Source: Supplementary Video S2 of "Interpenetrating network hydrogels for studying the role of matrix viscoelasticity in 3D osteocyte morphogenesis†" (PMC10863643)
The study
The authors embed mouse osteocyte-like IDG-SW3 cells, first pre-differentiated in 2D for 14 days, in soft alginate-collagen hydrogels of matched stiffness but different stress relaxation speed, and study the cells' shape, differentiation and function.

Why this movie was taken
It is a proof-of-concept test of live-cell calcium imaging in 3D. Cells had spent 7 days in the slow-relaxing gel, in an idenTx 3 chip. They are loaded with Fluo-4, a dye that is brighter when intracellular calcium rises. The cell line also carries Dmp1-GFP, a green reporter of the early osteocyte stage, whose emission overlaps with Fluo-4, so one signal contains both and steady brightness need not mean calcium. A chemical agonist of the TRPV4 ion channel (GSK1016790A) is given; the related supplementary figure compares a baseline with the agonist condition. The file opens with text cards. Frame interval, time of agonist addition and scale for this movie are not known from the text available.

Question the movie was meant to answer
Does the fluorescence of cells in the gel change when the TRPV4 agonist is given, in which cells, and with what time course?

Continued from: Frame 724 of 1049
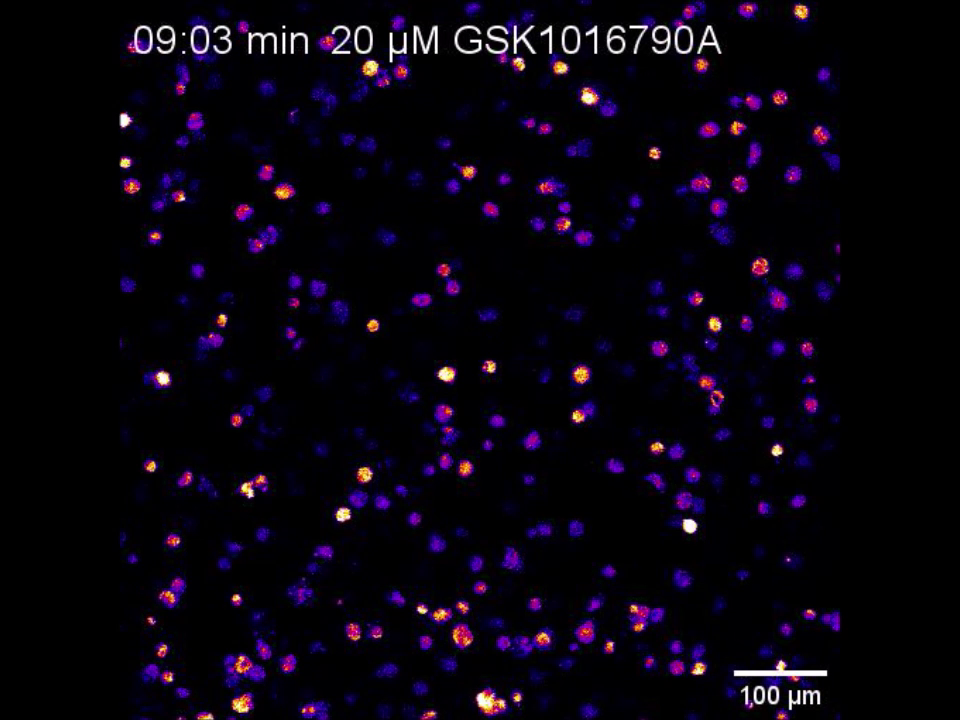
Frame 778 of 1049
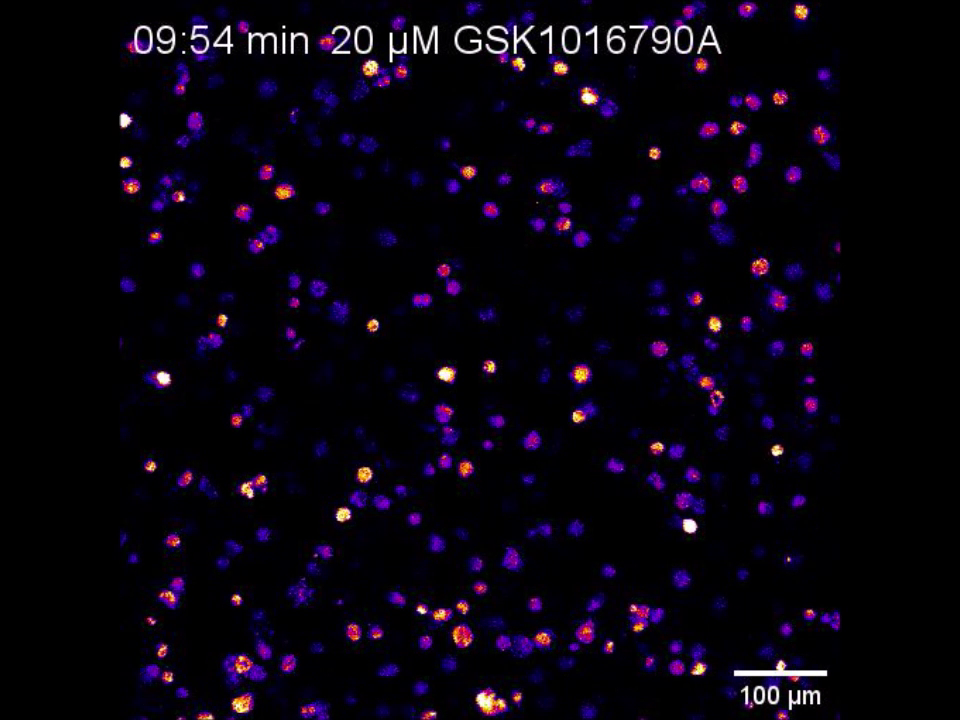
The embedded cells remain in the same quiet state from 09:03 to 09:54. No cell shows a calcium transient like the roughly minute-long one seen early on, only flicker within cells, and bright and dim neighbours keep their ranking. Influx and clearance therefore still appear balanced, nearly nine minutes after the agonist label appeared, although spikes of a few seconds could be missed.

The silence of most cells has two readings that this interval cannot separate. They may have little functional TRPV4, or channels that desensitised early, or their signal may be mostly Dmp1-GFP with too little responsive Fluo-4 to report a rise. The early responders show that the dye works in at least some cells; a calcium ionophore at the end would test the rest. The cell with the dark centre keeps its ring of signal, and no widespread loss of signal suggests that membranes are failing from calcium overload.

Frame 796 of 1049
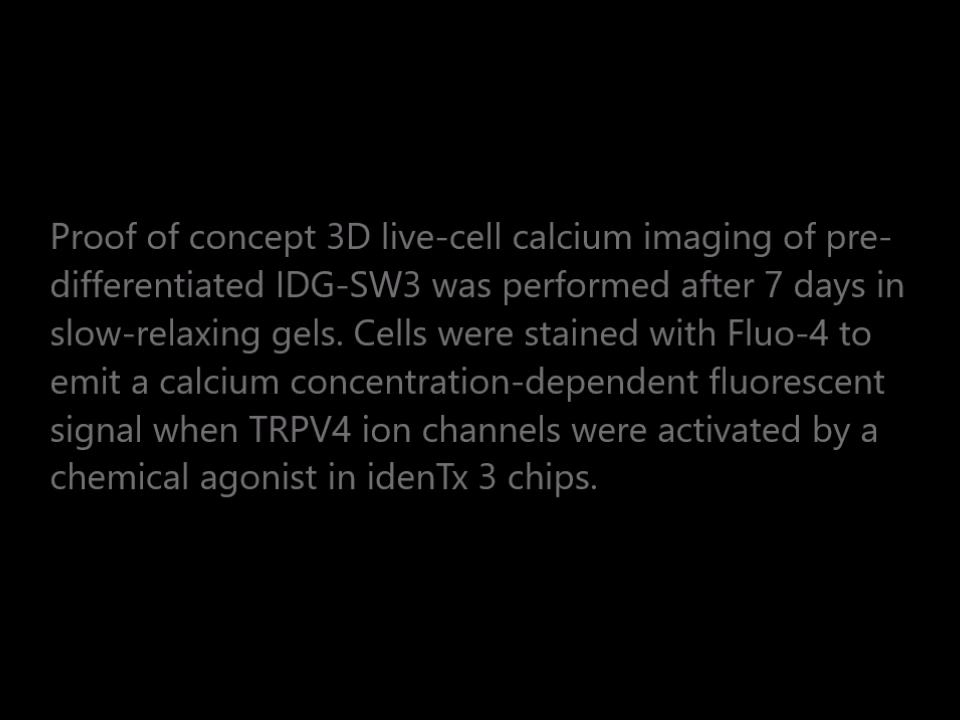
The cells have left view and a text card follows, so their last observed state is the quiet one at 09:54, and the loss of signal here is an edit, not a fall in calcium. The card says Fluo-4 was used to report calcium when the agonist activated TRPV4, which describes the design and adds no evidence about how many cells responded.

What the movie has shown so far is sparse but ordered: about 13 of some 300 cells gave a clear rise in the two minutes after the agonist label, broadly in sequence from one edge of the gel to the other, and nearly all then recovered, most within one to four minutes. This shows that some embedded cells can raise and then clear calcium, probably through TRPV4 as the drug reached them. Spontaneous activity or a jolt from the fluid fits the ordered delays poorly, but with no vehicle or TRPV4-blocker control the channel itself is not proven. A red calcium indicator would help separate weak responses from Dmp1-GFP background.

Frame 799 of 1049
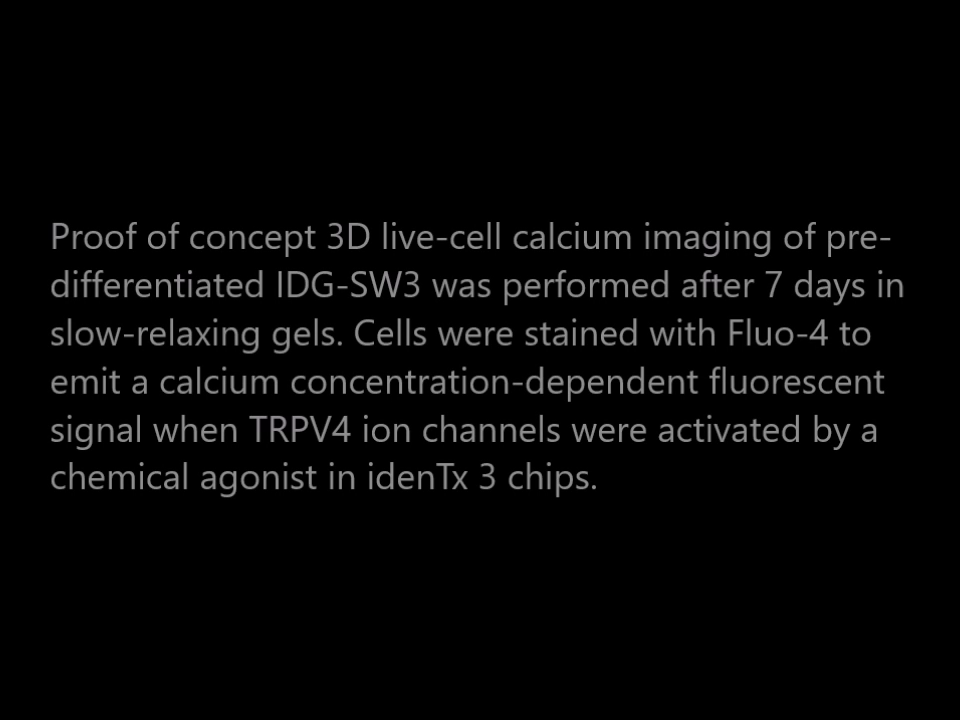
The embedded cells are still out of view: the text card is only fading in, so the brightening is an edit and says nothing about their calcium, their Dmp1-GFP or the activity of TRPV4. Their last observed state remains the quiet one at 09:54, and the earlier reading is neither strengthened nor weakened.

The card's wording, that Fluo-4 signalled when TRPV4 channels "were activated", states the intended mechanism. The cells themselves showed only sparse, staggered rises, and channel opening was not measured separately from calcium. A TRPV4 blocker that abolished those rises would be the most direct way to tie them to the channel.

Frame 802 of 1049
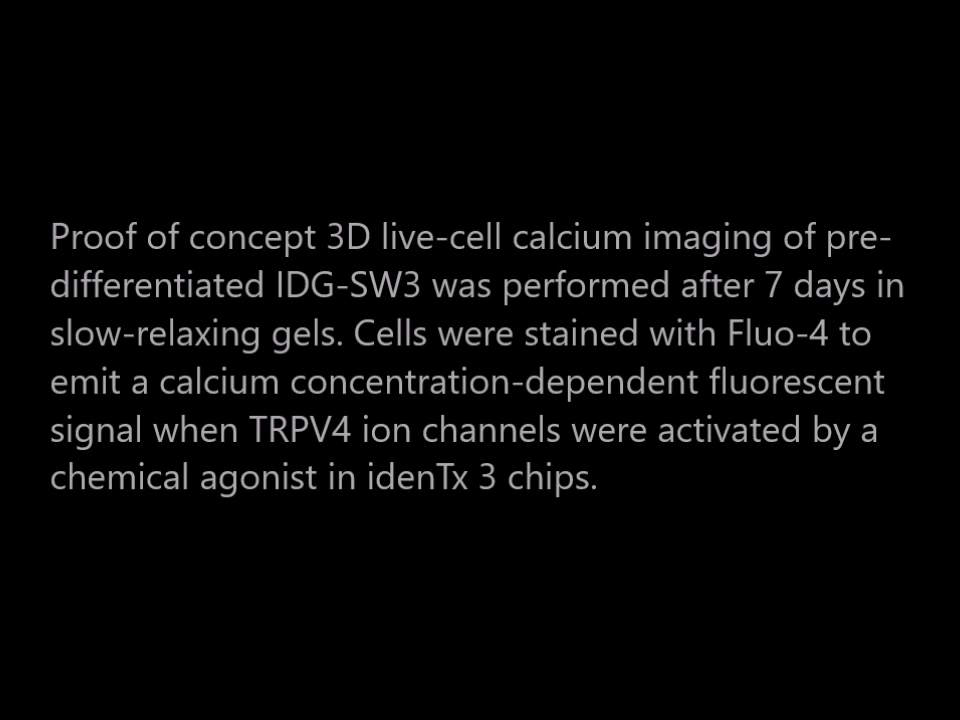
The embedded cells are still hidden behind the text card, which only continues to fade in, so this interval adds nothing about their calcium, their Dmp1-GFP or TRPV4 activity. The last evidence remains the quiet state at 09:54, after about a dozen single-cell rises that crossed the gel in order in the two minutes following the agonist label. A small minority of cells can raise calcium and nearly all of those clear it again, but the link to TRPV4 is probable rather than shown.

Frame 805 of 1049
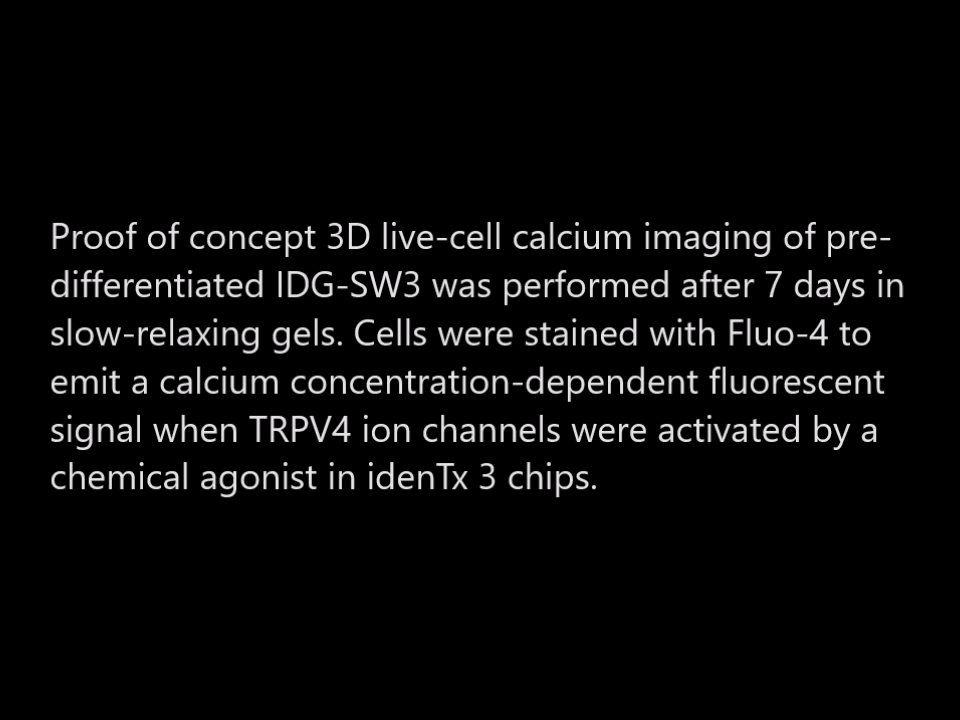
The embedded cells remain out of view while the same text card finishes fading in, so this interval carries no information about their calcium, their Dmp1-GFP or TRPV4 activity. Their last observed state is still the quiet one at 09:54: about 13 cells had raised calcium soon after the agonist label, in an order that followed their place across the gel, nearly all had cleared it, and most of the population showed no detectable change. TRPV4 opening remains a probable cause of those rises, not a demonstrated one.

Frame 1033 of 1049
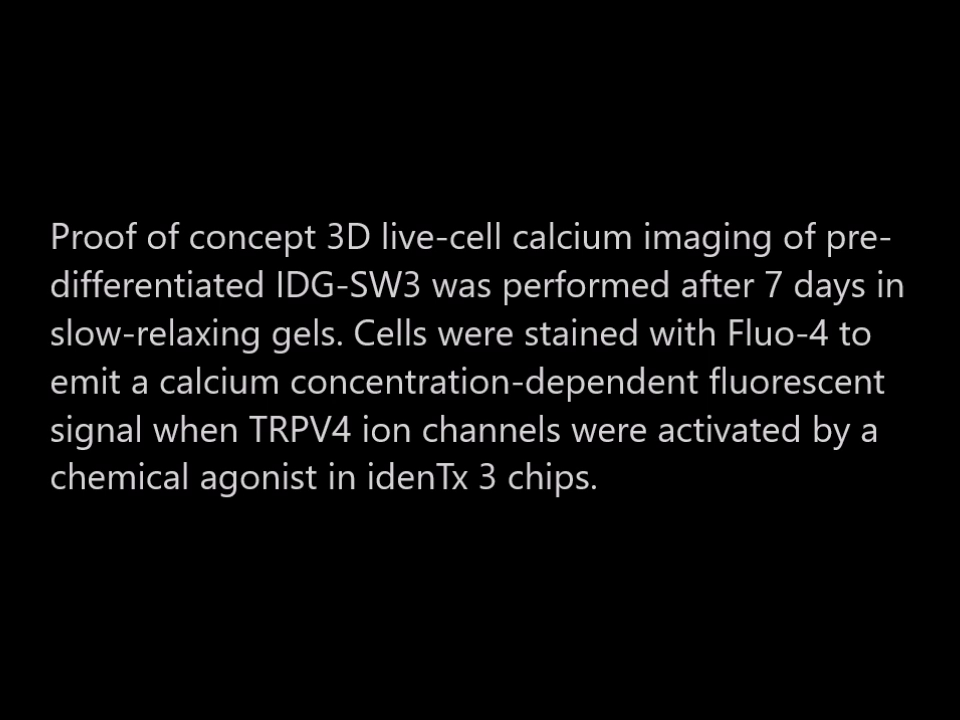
The embedded cells do not return: the same text card is held and then begins to fade out, so this interval adds nothing about their calcium, their Dmp1-GFP or TRPV4 activity, and their last observed state remains the quiet one at 09:54.

With the file nearly over, its question has a partial answer. About 13 of some 300 cells brightened in the two minutes after the agonist label, in an order running from one edge of the gel to the other, and nearly all recovered, while most cells stayed near baseline. Calcium entry through TRPV4 as the drug spread probably explains those rises, but no blocker or vehicle control confirms it. Because only the slow-relaxing gel was shown, the movie cannot say whether matrix relaxation speed alters how strongly these cells respond; that would need the same recording in fast-relaxing gels.

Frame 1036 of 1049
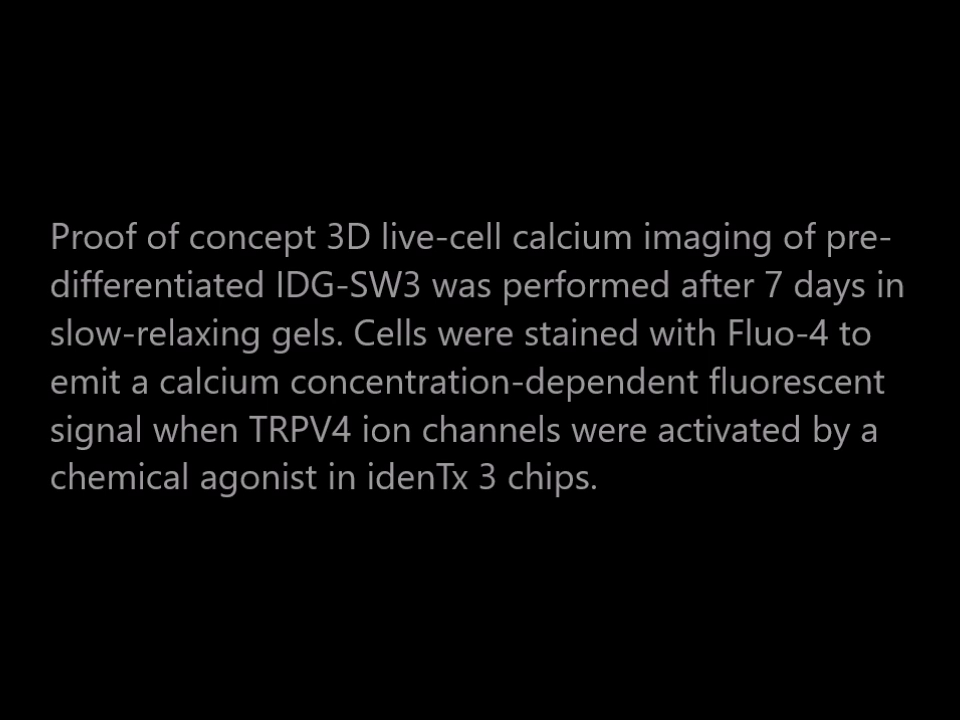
The embedded cells stay out of view while the closing text card fades, so this interval shows nothing about their calcium, their Dmp1-GFP or TRPV4 activity; the dimming is an edit. Their last observed state is still the quiet one at 09:54, and the conclusion stands: about 13 cells raised calcium in sequence across the gel soon after the agonist label, nearly all cleared it, and most cells showed no detectable change, with TRPV4 a probable but unproven cause.

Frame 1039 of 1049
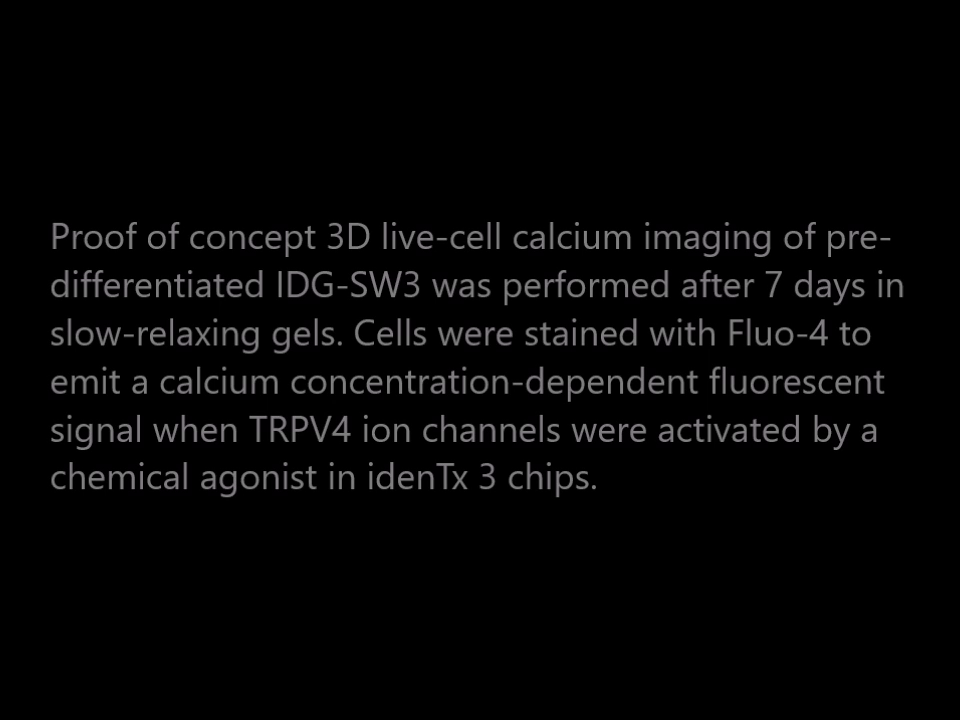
The embedded cells are still out of view as the closing card fades further, so this interval says nothing new about their calcium, their Dmp1-GFP or TRPV4 activity; the dimming is an edit. Their last observed state remains the quiet one at 09:54, and the conclusion is neither strengthened nor weakened: a small minority of cells raised calcium in sequence across the gel soon after the agonist label and nearly all cleared it, while most showed no detectable change, with TRPV4 a probable but unproven cause.

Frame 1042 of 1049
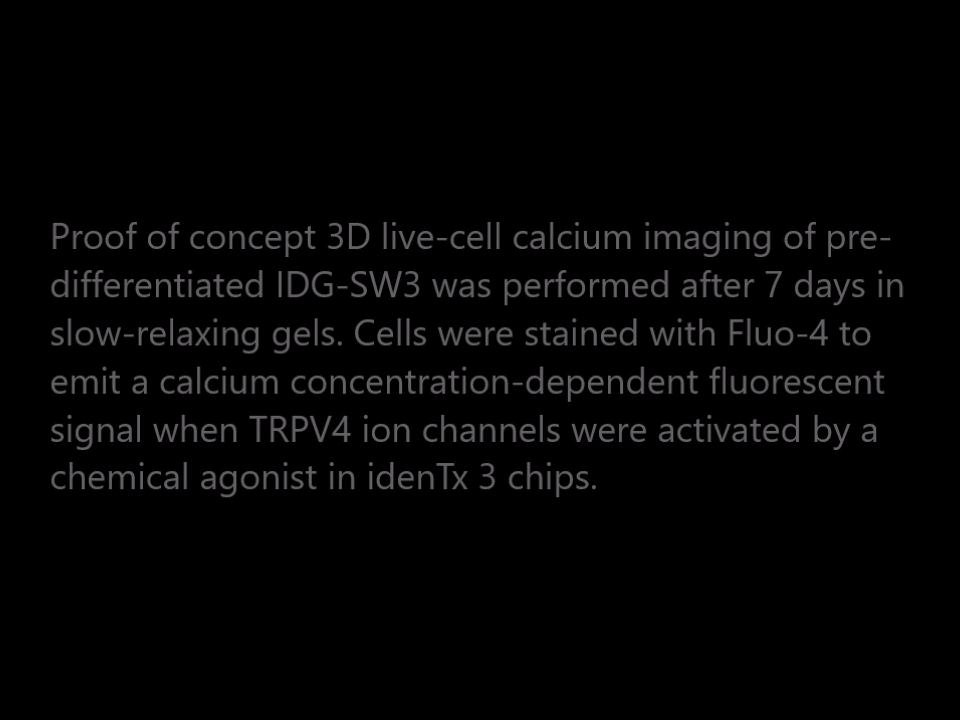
The embedded cells do not reappear while the closing card keeps fading, so this interval carries no information about their calcium, their Dmp1-GFP or TRPV4 activity. Their last observed state is still the quiet one at 09:54, and the conclusion holds: sparse, staggered rises in a few cells soon after the agonist label, with TRPV4 a probable but unproven cause and most cells showing no detectable change.

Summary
Osteocyte-like cells keep cytosolic calcium low by pumping it out or into the endoplasmic reticulum. Opening TRPV4 should let calcium in and brighten Fluo-4 within seconds, over a nearly constant Dmp1-GFP background. After 7 days in the slow-relaxing gel, the cells appeared mostly rounded, single or in small clusters, and differed widely in resting brightness at 00:00. They held steady through a minute of baseline; the agonist label appeared at 01:00 and the gel shifted by about 2 µm. From about 01:15 single cells brightened one after another, first near one edge of the imaged gel and by about 02:18 near the opposite edge, with the last brief transients near 03:00. About 13 of some 300 cells gave clear transients. Most lasted one to four minutes at half height, the last few under a minute. From 04:42 to 09:54 no clear new transient appeared, the slowest responder kept recovering, and most cells kept their brightness ranking. Calcium entry and removal therefore seemed balanced again, with no sign of widespread calcium overload or cell death. Text cards occupied the start and end.

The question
The movie answers this partly. Fluorescence rose in about 4% of cells, several initially dim, and most showed no detectable rise. The first response began about 15 s after the label, and onsets in the first nine responders followed distance across some 700 µm of gel over about a minute. Frames 181–247 show the baseline and label change, 247–337 most rises, 337–466 the last rises and most declines, and 466–778 the slow tail and quiet period. A drug front entering from one side explains the order better than spontaneous activity or a jolt that reached all cells together, so TRPV4 is a probable cause. No vehicle or blocker control proves it. Saturated cells and Dmp1-GFP may hide weaker responses, and cells that stepped up or down with the gel shift probably changed focus.

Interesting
First, transients ended while agonist was nominally still present. In transfected HeLa cells TRPV4 partly desensitises to this agonist after about a minute, yet calcium stays high for over 30 min (PMC3038856). These cells may carry fewer channels or remove calcium more strongly; confidence in the transients is high, in the cause low. Repeating the dose, applying ionophore, and adding a TRPV4 blocker would test this.

Second, the rises swept across the gel, but did not visibly spread between touching cells, and no long processes were resolved. Diffusing drug probably set the order, each cell answering alone, although a released signal such as ATP could also travel this fast. Confidence is fairly high for the order and moderate for the cause. Supplying agonist from the opposite side with a fluorescent tracer, and degrading ATP, would test it; connexin 43 staining and dye transfer would test coupling.

Third, some bright cells had patchy interiors, and one kept a dark centre ringed by signal. Fluo-4 may be trapped in organelles, or a vacuole or nucleus may exclude signal in an unhealthy cell. The pattern is clear, its meaning uncertain. Organelle, nuclear and viability stains, plus a red calcium indicator separable from Dmp1-GFP, would help.

